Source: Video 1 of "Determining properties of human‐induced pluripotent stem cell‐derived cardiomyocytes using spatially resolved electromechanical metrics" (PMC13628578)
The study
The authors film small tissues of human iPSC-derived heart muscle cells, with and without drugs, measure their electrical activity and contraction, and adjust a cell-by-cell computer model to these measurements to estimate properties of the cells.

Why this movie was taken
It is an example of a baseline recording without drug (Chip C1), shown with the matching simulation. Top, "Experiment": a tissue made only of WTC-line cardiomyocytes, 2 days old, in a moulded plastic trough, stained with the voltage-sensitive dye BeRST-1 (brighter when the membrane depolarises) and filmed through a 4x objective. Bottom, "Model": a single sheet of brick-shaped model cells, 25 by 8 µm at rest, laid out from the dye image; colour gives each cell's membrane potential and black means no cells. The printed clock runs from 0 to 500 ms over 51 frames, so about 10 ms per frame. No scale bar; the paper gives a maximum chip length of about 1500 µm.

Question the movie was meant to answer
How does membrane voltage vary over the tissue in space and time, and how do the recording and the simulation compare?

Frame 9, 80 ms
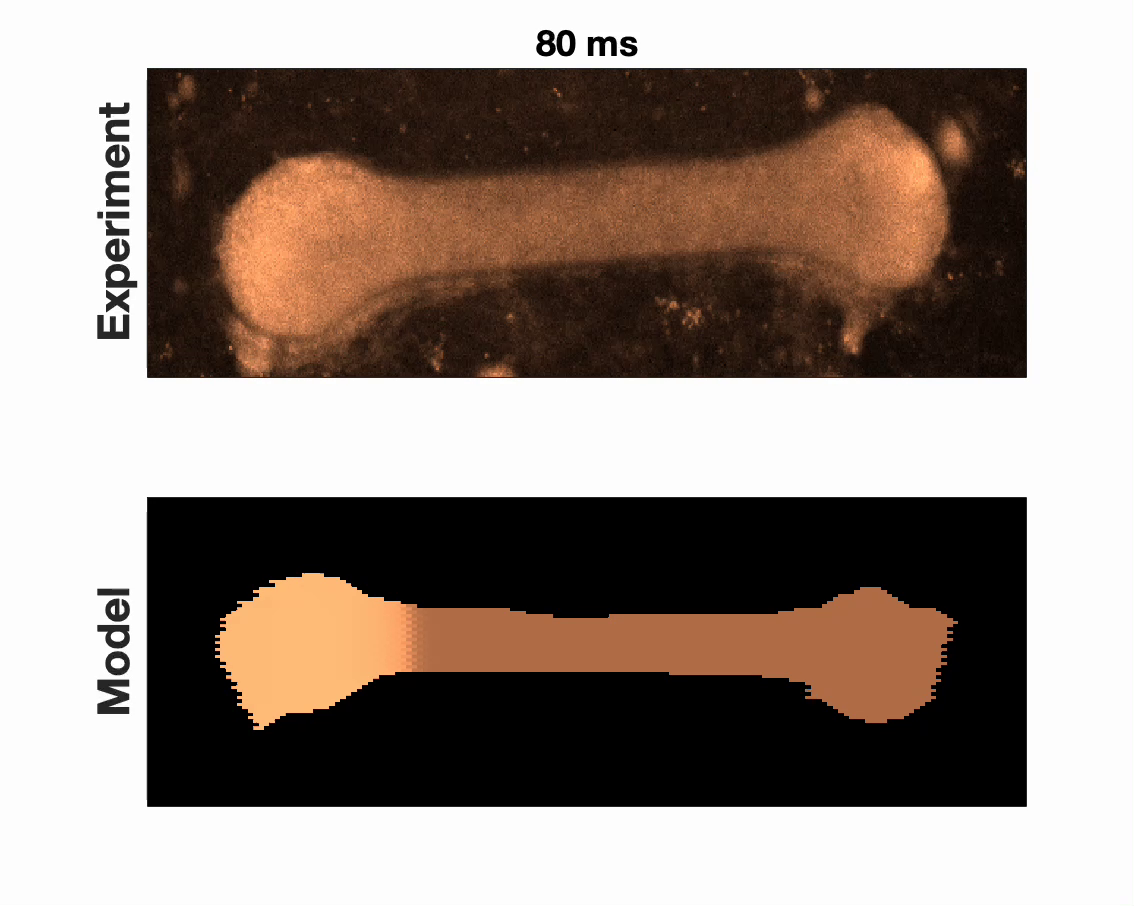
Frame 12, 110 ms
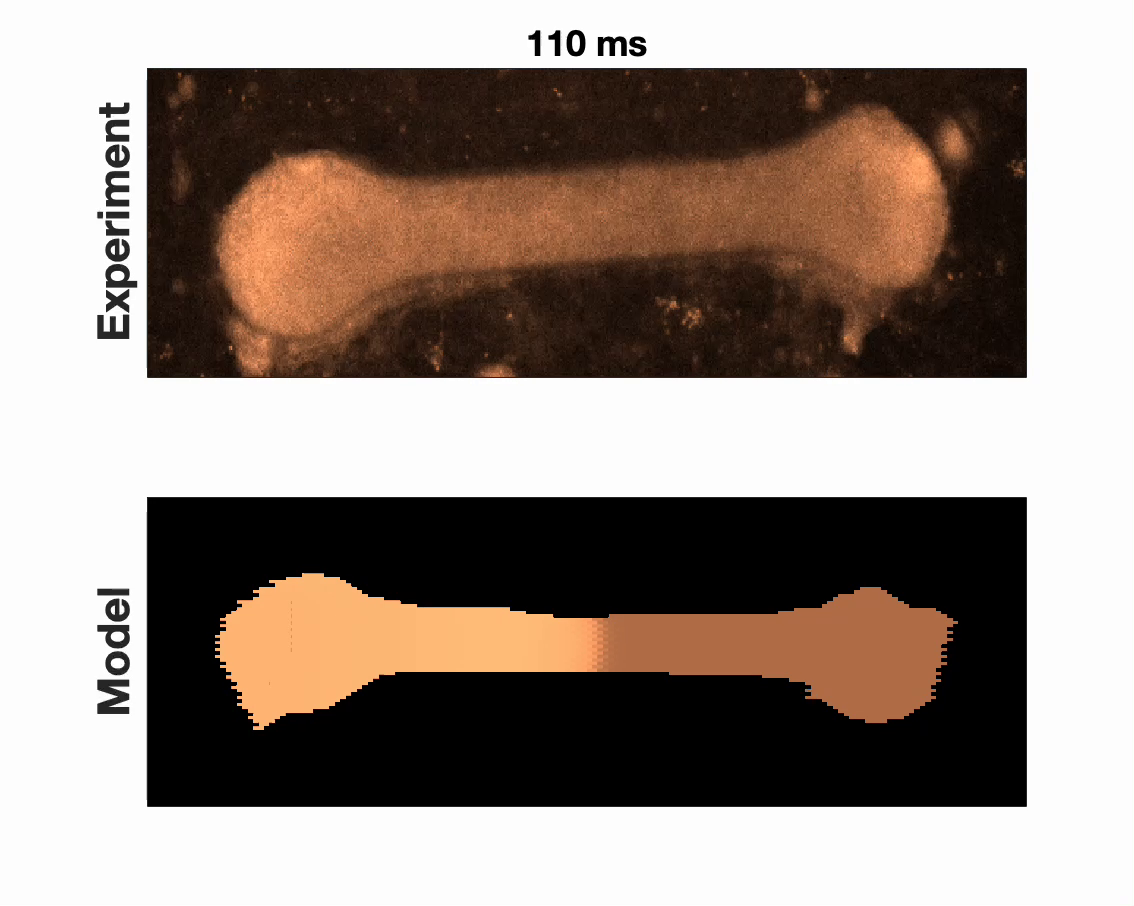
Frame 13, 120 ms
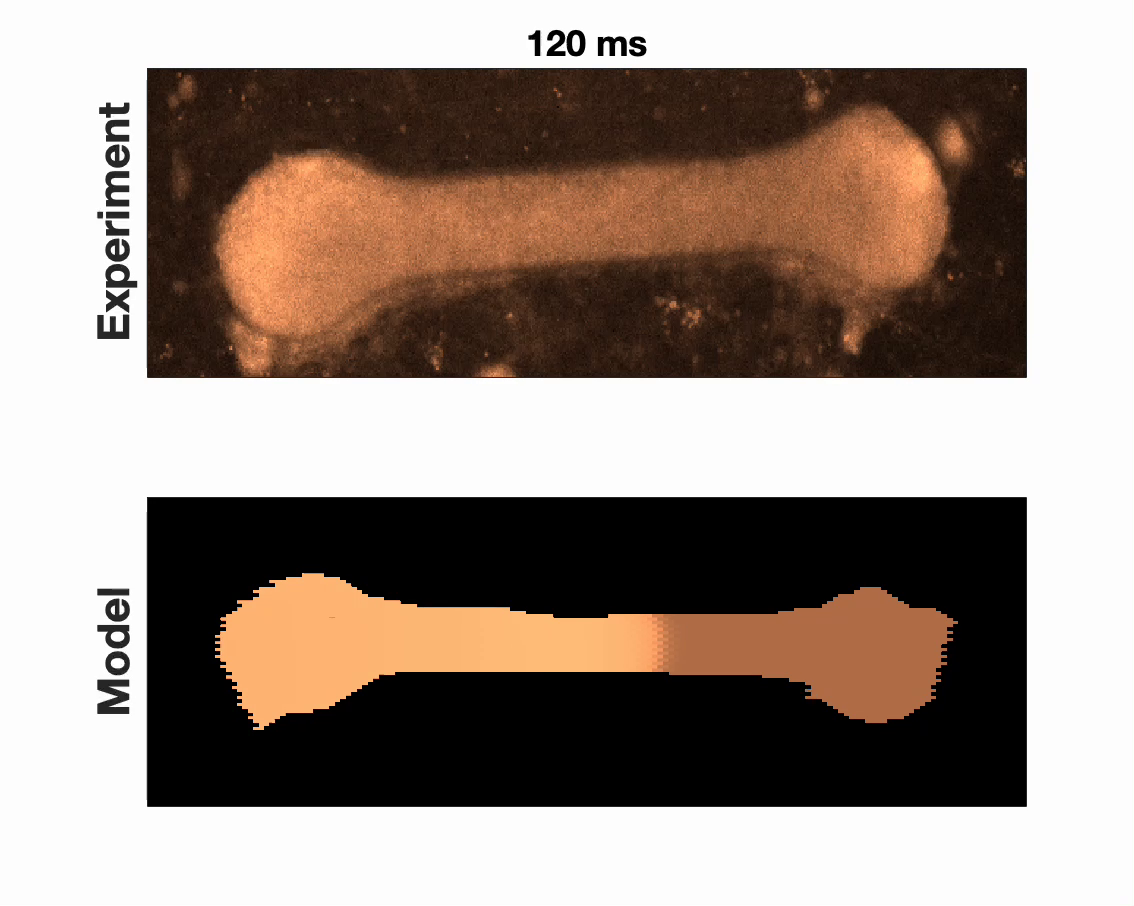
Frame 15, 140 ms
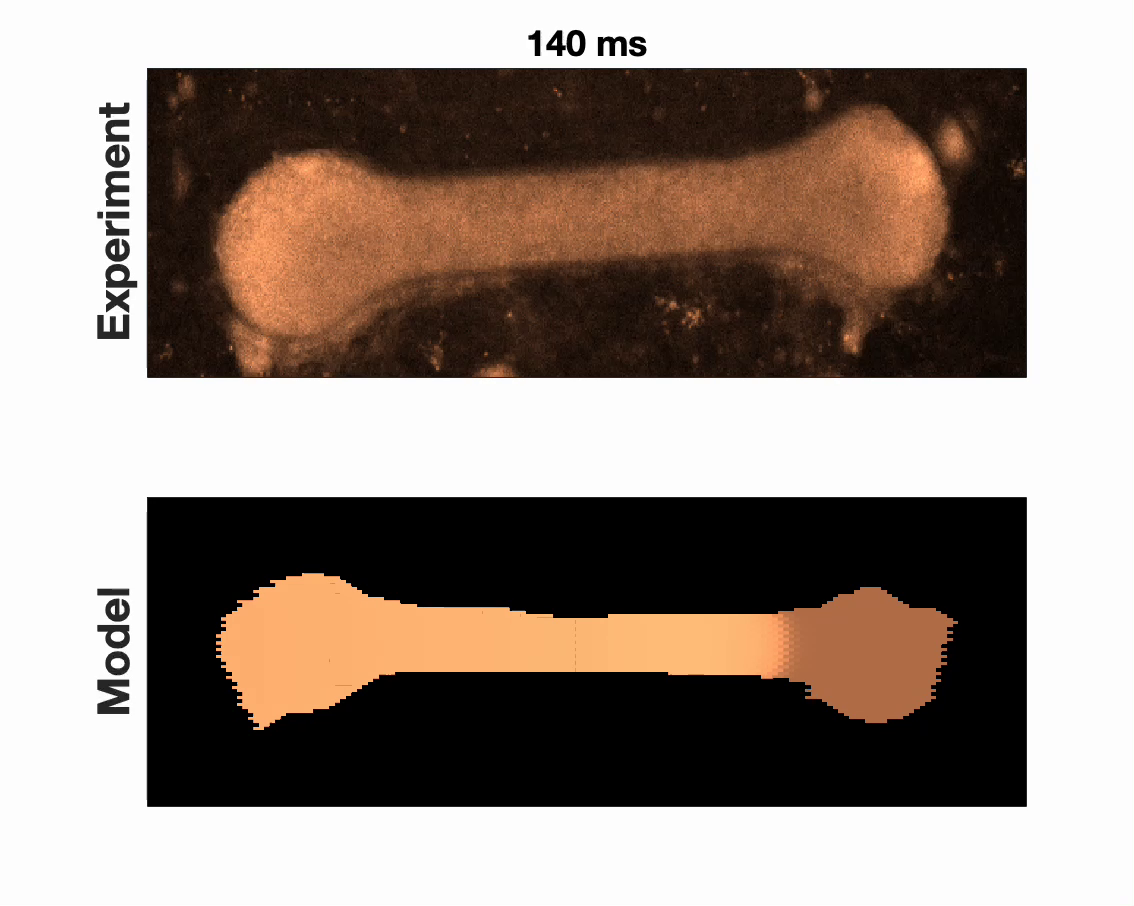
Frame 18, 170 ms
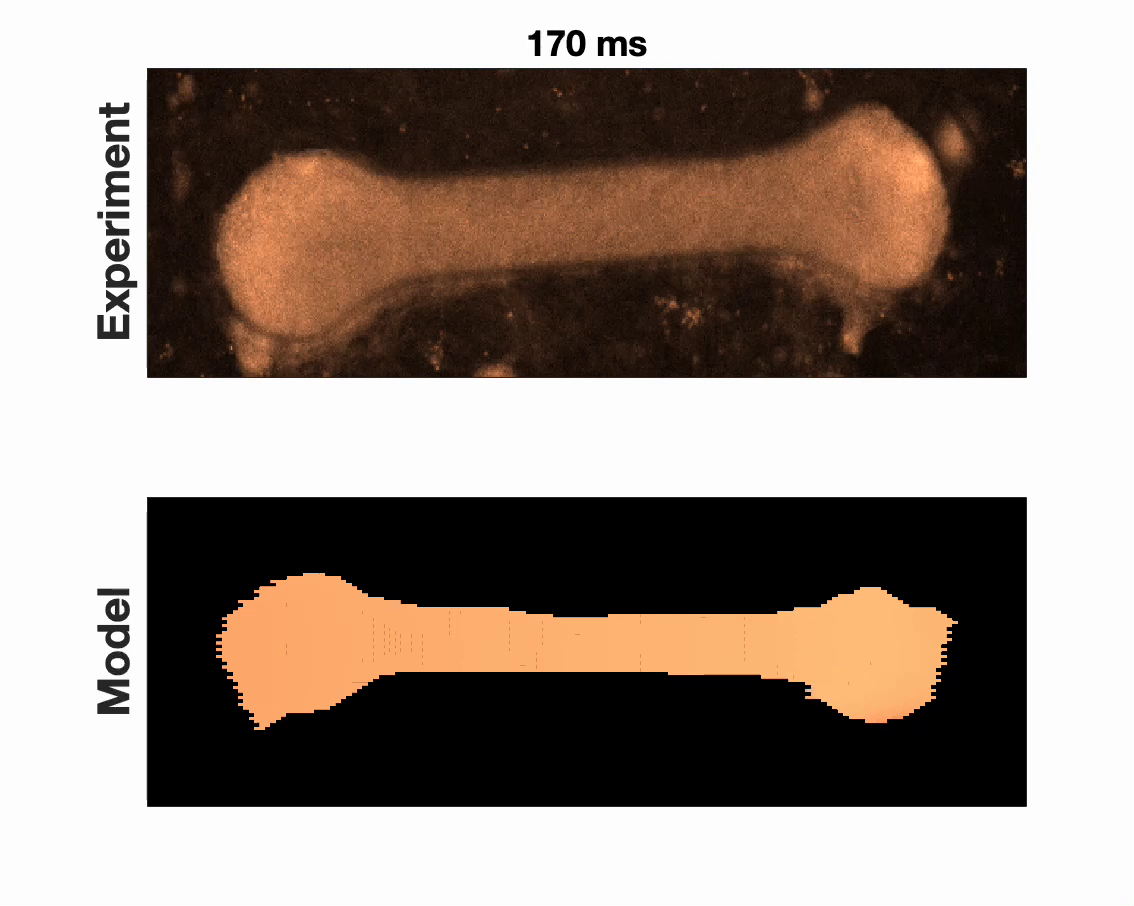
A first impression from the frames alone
Living knobs push outward as they contract, while the model's ends draw in. Frames (displacements from my notes): the starting knob's margin moves out from about 80 ms to about 13 µm, and the far knob's from 180 ms to about 5 µm. Each movement starts 10-20 ms after that knob fires, and each reverses after that knob repolarises. The ends of the shaft draw together meanwhile. The model does the opposite: its ends move in by about 7 µm. Because the movement is locked to local voltage at two different times, it is part of contraction and not drift or leftover relaxation. Inference: knobs held at their base may flatten and spread, or thick knobs may rotate as the shaft pulls on one layer. A single-sheet model cannot do either. If so, mechanical parameters fitted to end displacement could have the wrong sign locally.

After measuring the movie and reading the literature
Heart-tissue ends move outward when they beat
In one beat of one strip of lab-grown human heart muscle, the outer caps of both rounded ends moved outward by roughly 7-10 micrometres, each shortly after its own electrical firing, while the strip between them shortened and the matching computer model's ends moved inward.

What is missing comes first. There is one beat of one tissue, no contraction blocker and no view from the side, so the cause cannot be tested. The only other movie, of another chip, cell line and age, does not show the effect: its outer margins are still or move slightly inward, though its left mid-knob shifts outward by 0.3 px.

Within Video 1 the observation holds. A strip of heart muscle should shorten when it beats, and the model's ends draw in by about 3 px, some 5-7 µm. In the living tissue the shaft shortens (strain -1.7 %), yet the outer caps of both knobs move outward: about 10 µm at the starting end and 7 µm at the far end, against resting scatter of 0.1 px. The count is 2 of 2 knobs, in 7 of 10 margin directions on the left and 8 of 9 on the right. Simulated brightening or blur does not reproduce it. Texture inside follows: 87 of 145 left and 74 of 97 right windows move outward, against 16 of 138 and 15 of 97 at rest.

Each cap moves 10-20 ms after its knob fires and recoils about 100 ms after it repolarises, and the two ends are 90 ms apart in both. The far cap also stays out about 90 ms after the neighbouring shaft is back. This favours local contraction over a pull from the shaft. The far cap's stillness before firing is weaker evidence, because the nearest shaft fires only 10-40 ms earlier.

How the caps move out is not known. Projected area rises about 3 %, which in nearly incompressible tissue suggests flattening. But pure translation fits the margins almost as well as translation plus swelling, the lower-left margin does not move, and both knobs shift upward. Tilt or lift of a thick knob is therefore nearly as likely. The left knob recovers; the right has recovered only about 38 % of its area gain when the movie ends.

The first reader's consequence for fitting fails as worded: the paper summarises motion as a pixel change without direction. What remains is that such a measure cannot notice opposite directions in model and tissue. The paper concedes simplified 3D structure and mechanics, and no passage read reports the outward motion; its data figures were not available. The nearest paper opened, PMC9662801, shows passive stretch of a killed region; outward motion of an active cap would be new, though my search was limited.

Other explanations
1. Out-of-plane tilt, lift or rotation of a thick knob over its pillars or the trough wall (about 40 % as geometry; it may itself be driven by local contraction). For: translation alone fits the margins, lower-left margin does not move, shared upward component, out-of-focus blob beside the right knob shifts and dims. Against: interior affine fit shows positive strain in both axes and only 0.2-0.4° in-plane rotation. No z data, so open.
2. Passive pull or squeeze from the shaft (about 15 %). Against: late recoil of the right cap relative to the shaft. The right cap is still at 100-150 ms while left and middle shaft are active, but this is weak evidence: the nearest shaft fires only at about 130-160 ms, leaving little time for force.
3. Brightness artefact (<2 %): simulated gain changes shift the edge 0 px, tissue-only +20 % at most 0.25 px, and displacement outlasts the bright phase by about 100 ms.
4. Focus blur alone (<3 %): simulated blur moves the edge inward 0.1-0.4 px; measured edge slopes changed in mixed ways.
5. Drift (<1 %): caps move in opposite x directions at different times; fixed background 0-0.3 px.

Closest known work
Nearest opened: PMC9662801 (word search), cardiac microtissue with a laser-killed centre stretched (+0.6 %) during contraction. Same: part of an engineered tissue lengthens in systole. Different, and what would be new: here the part moving outward is an electrically active end cap that follows its own firing.
PMC4352848 (word search): cardiac chip with block-matching motion vectors averaged as amplitudes; nothing on end caps in the passages seen.
PMC12895230 (word search): sensors show more tensile longitudinal and more compressive lateral stress as the tissue compacts; no spreading cap in the passages seen.
PMC11653763 (word search): tissue-specific finite-element model compared at the posts; no outward bulging in the passages seen.
PMC5805275 (not opened): MUSCLEMOTION; the source paper says it uses the same pixel-difference approach.
PMC6895104 (not opened): digital image correlation strain in beating cardiomyocyte tissue; a suitable method.

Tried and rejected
Gain, blur and drift as causes. The reader's consequence that parameters fitted to end displacement could have the wrong sign: rejected as worded, since the paper's mechanical measure is a direction-free pixel change and I found no fit of C1 to its margins. Even swelling of the whole knob: rejected for the left (3 of 10 directions do not move; no positive dilation term). My earlier statement that area largely recovers in each knob: withdrawn for the right. The reader's refutation (texture moves in while the edge moves out): not met, although 18 of 145 left windows move inward, about the resting rate. Video 2: tracking detects both beats (up to 0.7 px) but no outward outer margin. Video 2 counts weakly against generality because chip, cell line, age and imaging all differ.

